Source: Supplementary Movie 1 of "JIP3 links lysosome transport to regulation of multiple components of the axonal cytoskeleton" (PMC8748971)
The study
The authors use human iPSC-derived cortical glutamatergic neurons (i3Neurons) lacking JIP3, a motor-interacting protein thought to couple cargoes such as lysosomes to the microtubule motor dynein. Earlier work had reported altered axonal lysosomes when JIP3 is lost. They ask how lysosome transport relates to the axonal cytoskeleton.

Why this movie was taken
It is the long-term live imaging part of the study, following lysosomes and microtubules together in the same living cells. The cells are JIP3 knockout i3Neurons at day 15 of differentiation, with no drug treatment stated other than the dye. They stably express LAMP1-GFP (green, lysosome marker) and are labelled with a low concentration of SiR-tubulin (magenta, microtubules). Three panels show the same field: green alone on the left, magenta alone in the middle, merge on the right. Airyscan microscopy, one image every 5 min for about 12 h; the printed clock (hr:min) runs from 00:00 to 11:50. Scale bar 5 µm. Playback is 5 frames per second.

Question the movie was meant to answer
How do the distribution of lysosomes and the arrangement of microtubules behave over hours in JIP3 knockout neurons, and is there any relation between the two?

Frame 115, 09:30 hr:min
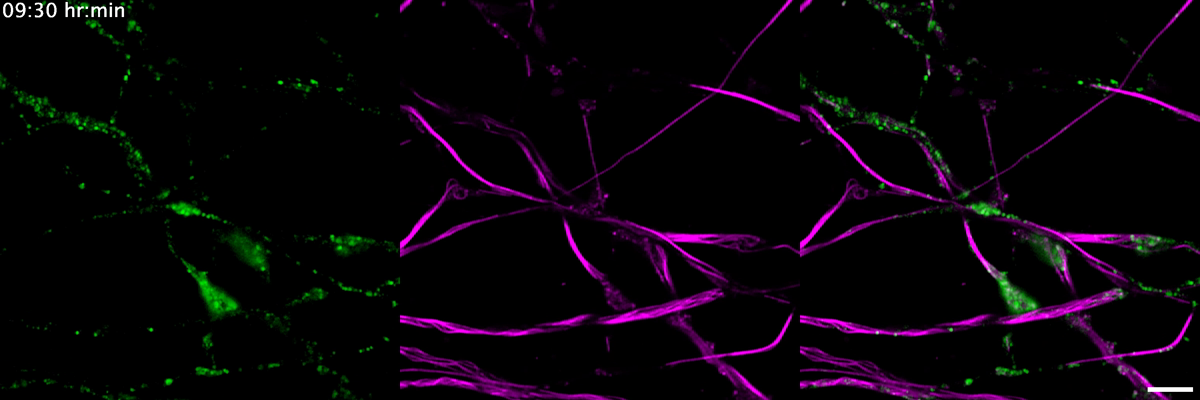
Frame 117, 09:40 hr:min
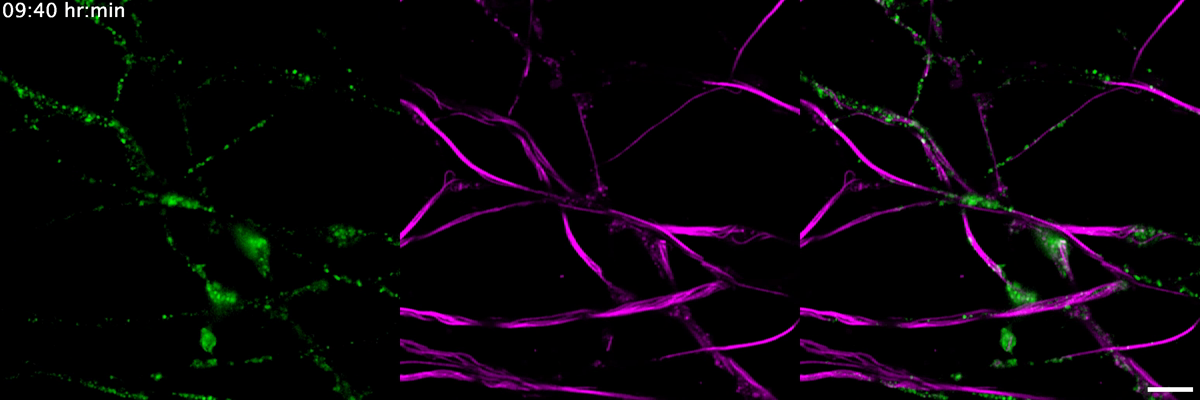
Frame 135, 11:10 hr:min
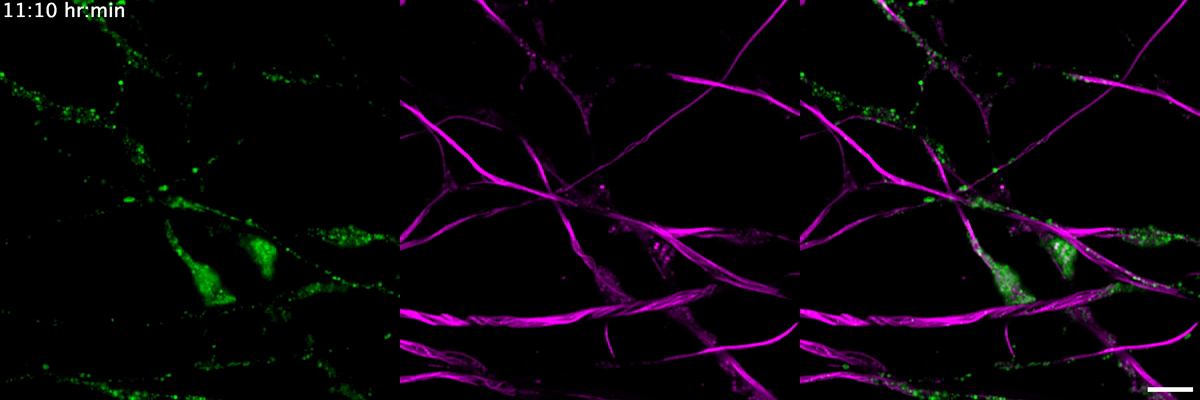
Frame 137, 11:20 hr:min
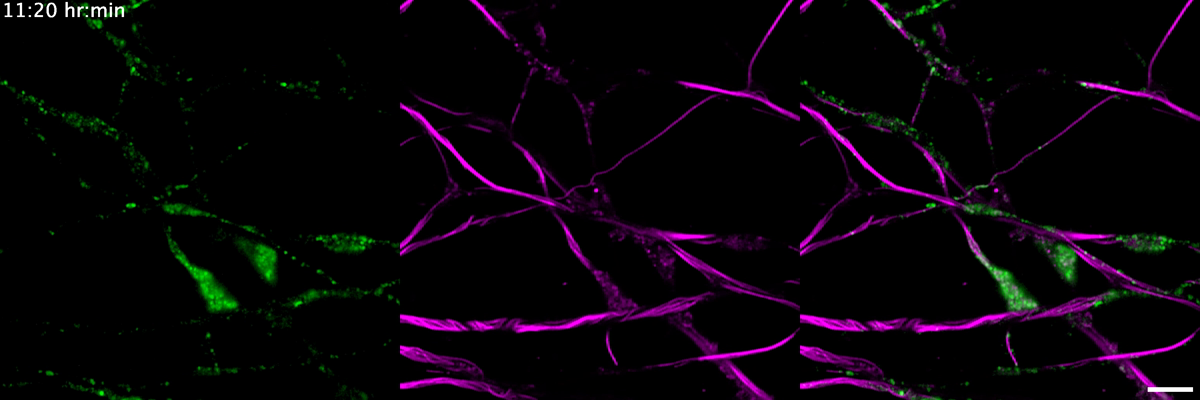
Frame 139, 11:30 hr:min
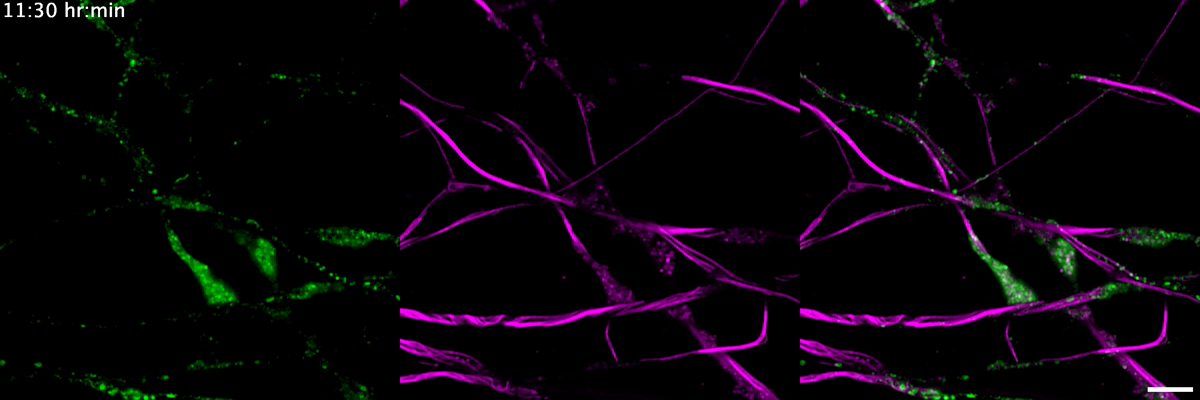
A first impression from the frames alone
Microtubule loops may form where a bundle loses its onward track, rather than where lysosomes are packed. Seen: at 03:20 to 04:05 and around 07:00 to 07:25 the left bundle sweeps through its bend as a smooth arc toward the crossing, without a clear loop. At 09:05 to 09:45 it ends at the bend in a small closed loop, its onward arm is weak or absent, and LAMP1 is sparse. The right-hand bundle also loops at its tapered end at 07:00, and a small ring sits at the end of a visible upper-left strand at 09:05. Inference: a pushed or growing bundle that cannot continue curls back on itself. This could explain why loops match lysosome packing at some sites only, since both would follow from an interrupted track.

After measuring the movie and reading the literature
Lost tracks do not reliably predict microtubule loops
At one branch point in nerve cells lacking JIP3, microtubules made loops in two episodes, one while the track beyond was strong and one while it was weak, and that neurite showed almost no lysosome label, so this movie does not show that lost tracks rather than packed lysosomes cause loops.

What cannot be settled comes first. The movie has no end marker, volume stack, all-lysosome dye or control, so free ends, causes and unlabelled lysosomes are untested. The left-site evidence is one junction with two loop episodes.

The reader saw small microtubule loops in JIP3-knockout neurites and proposed that they form where a bundle loses its onward track, not where lysosomes are packed. One loop is exactly where described. At the left bend a strand curls into a pigtail from 09:00 to about 09:55, while the arm leading on is thin and beaded.

The rule does not hold across the rest of the movie at that junction. The bend is a three-way branch web. A ring appears there at 04:50, and at frames 58-63 loops are scored in 6 of 6 frames while the arm, measured beyond the loop, is strong (1137, against 449 in the late episode). After 10:00 the arm is weakest (264) and loops are almost gone, 2 of 23 frames. Loops occur in 9 of 31 interrupted and 24 of 92 continuous frames, or 3 of 14 and 30 of 109 with the farther measurement.

Some measurements favour the reader. The strongest-arm stretch has 0 of 13 loops. The pigtail shape is seen only with a weak arm, and around frames 76-80 strands also hairpin or taper near where the arm meets the upper bundle. So an interruption may have helped that one curl. It does not predict looping.

The contrast with lysosomes also fails. The left neurite shows no LAMP1-GFP above 25 of 255 after frame 20, while 79% of random bright-tubulin boxes do show bright LAMP1. It may simply not express the marker. The other two examples, the right-hand hairpin and the upper-left ring, both lie inside packed swellings, at the 91st and 99th LAMP1 percentile.

The source paper reports loops in lysosome-filled swellings and says timing could not settle cause and effect. Its Fig 4 uses this movie and boxes the upper-left swelling; the left junction's loops are not described. Its controls also show small loops or splayed strands, with about a fifth of control neurites scored as looped. That obstructed or unguided microtubules curl is an established model.

My reading, at about 65%: intermittent looping in a branch web of a neurite without visible marker, plus two instances of the published phenotype. What is left as new is small: loops coming and going at one junction without a visible lysosome pile-up.

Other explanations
(a) Reader's idea: a bundle that cannot continue curls back. For: the late pigtail sits at a strand end beside a thin beaded arm (1 event), and frames 76-80 show some ends. Against: strong-arm ring at 58-63; 2 of 23 when the arm is weakest; no excess of loops in interrupted frames; its other 2 examples are in packed swellings. As a general rule about 10%; as a contributor to the one late curl about 35-40%.
(b) The arm only left the focal plane or merged with its neighbour, so no track was lost. For: tubulin gaps come and go elsewhere in the movie. Against: faint beads stay in the arm's place. Not testable without a stack; about 30%, compatible with the best explanation.
(c) An unlabelled lysosome pile-up drives the left loops. Not excluded; about 25%.
(d) Growth or motor forces buckle microtubules regardless of ends or cargo (local axon homeostasis model). Fits the shape changes between frames; untested; about 40%, overlapping.
(e) SiR-tubulin (taxane-based, established knowledge) or light effect. Loops are also in fixed alpha-tubulin staining; about 10% as main cause.

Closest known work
Nearest: PMC8748971 (source, opened): looped microtubules in JIP3-KO swellings, and less often in control neurites. Same: the right and upper-left loops. Differs: no test of onward track, no loop without LAMP1 discussed.
Nearest for the mechanism: PMC6842214 (opened by keyword): local axon homeostasis model. Axonal microtubules tend to curl under motor force, by buckling or off-track growth; pinning and collisions make micrometre loops in gliding assays; looped bundles in growth cones are noted. Same: the general idea that obstructed microtubules curl. Differs: not JIP3, no live branch-junction loop.
PMC12933142 (opened by keyword): disturbed GSK-3beta, acting through Shot and Tau, gives curled microtubules in axon swellings. Different cause.
PMC3846809 (opened by keyword): looped microtubules in swellings as transport traps.
PMC3585007 (not opened, abstract only): zebrafish jip3 mutants with lysosome-filled terminal swellings.
Left as new: only the live appearance and disappearance of loops at one branch junction with almost no LAMP1-GFP (n = 1 junction).

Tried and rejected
Phase-correlation registration failed; replaced by template tracking of the junction. Hole-contrast cuts of 25, 40 and 60 keep both episodes (17/15/10 frames at 58-79; 13/9/4 at 106-120; 2/1/0 at 121-143; 0 at 80-105). Interruption cuts of 20-80 and exclusion of frames before 38 tried; none rescues the idea. The near-arm box overlaps the loop and hairpin, so a farther box was measured: same conclusion, but frames 76-80 are no longer clean strong-track cases. A rank test across frames is not used, because frames are autocorrelated. Field-wide ring detection is automatic and unchecked, supporting only. First arm LAMP1 script crashed, rerun.

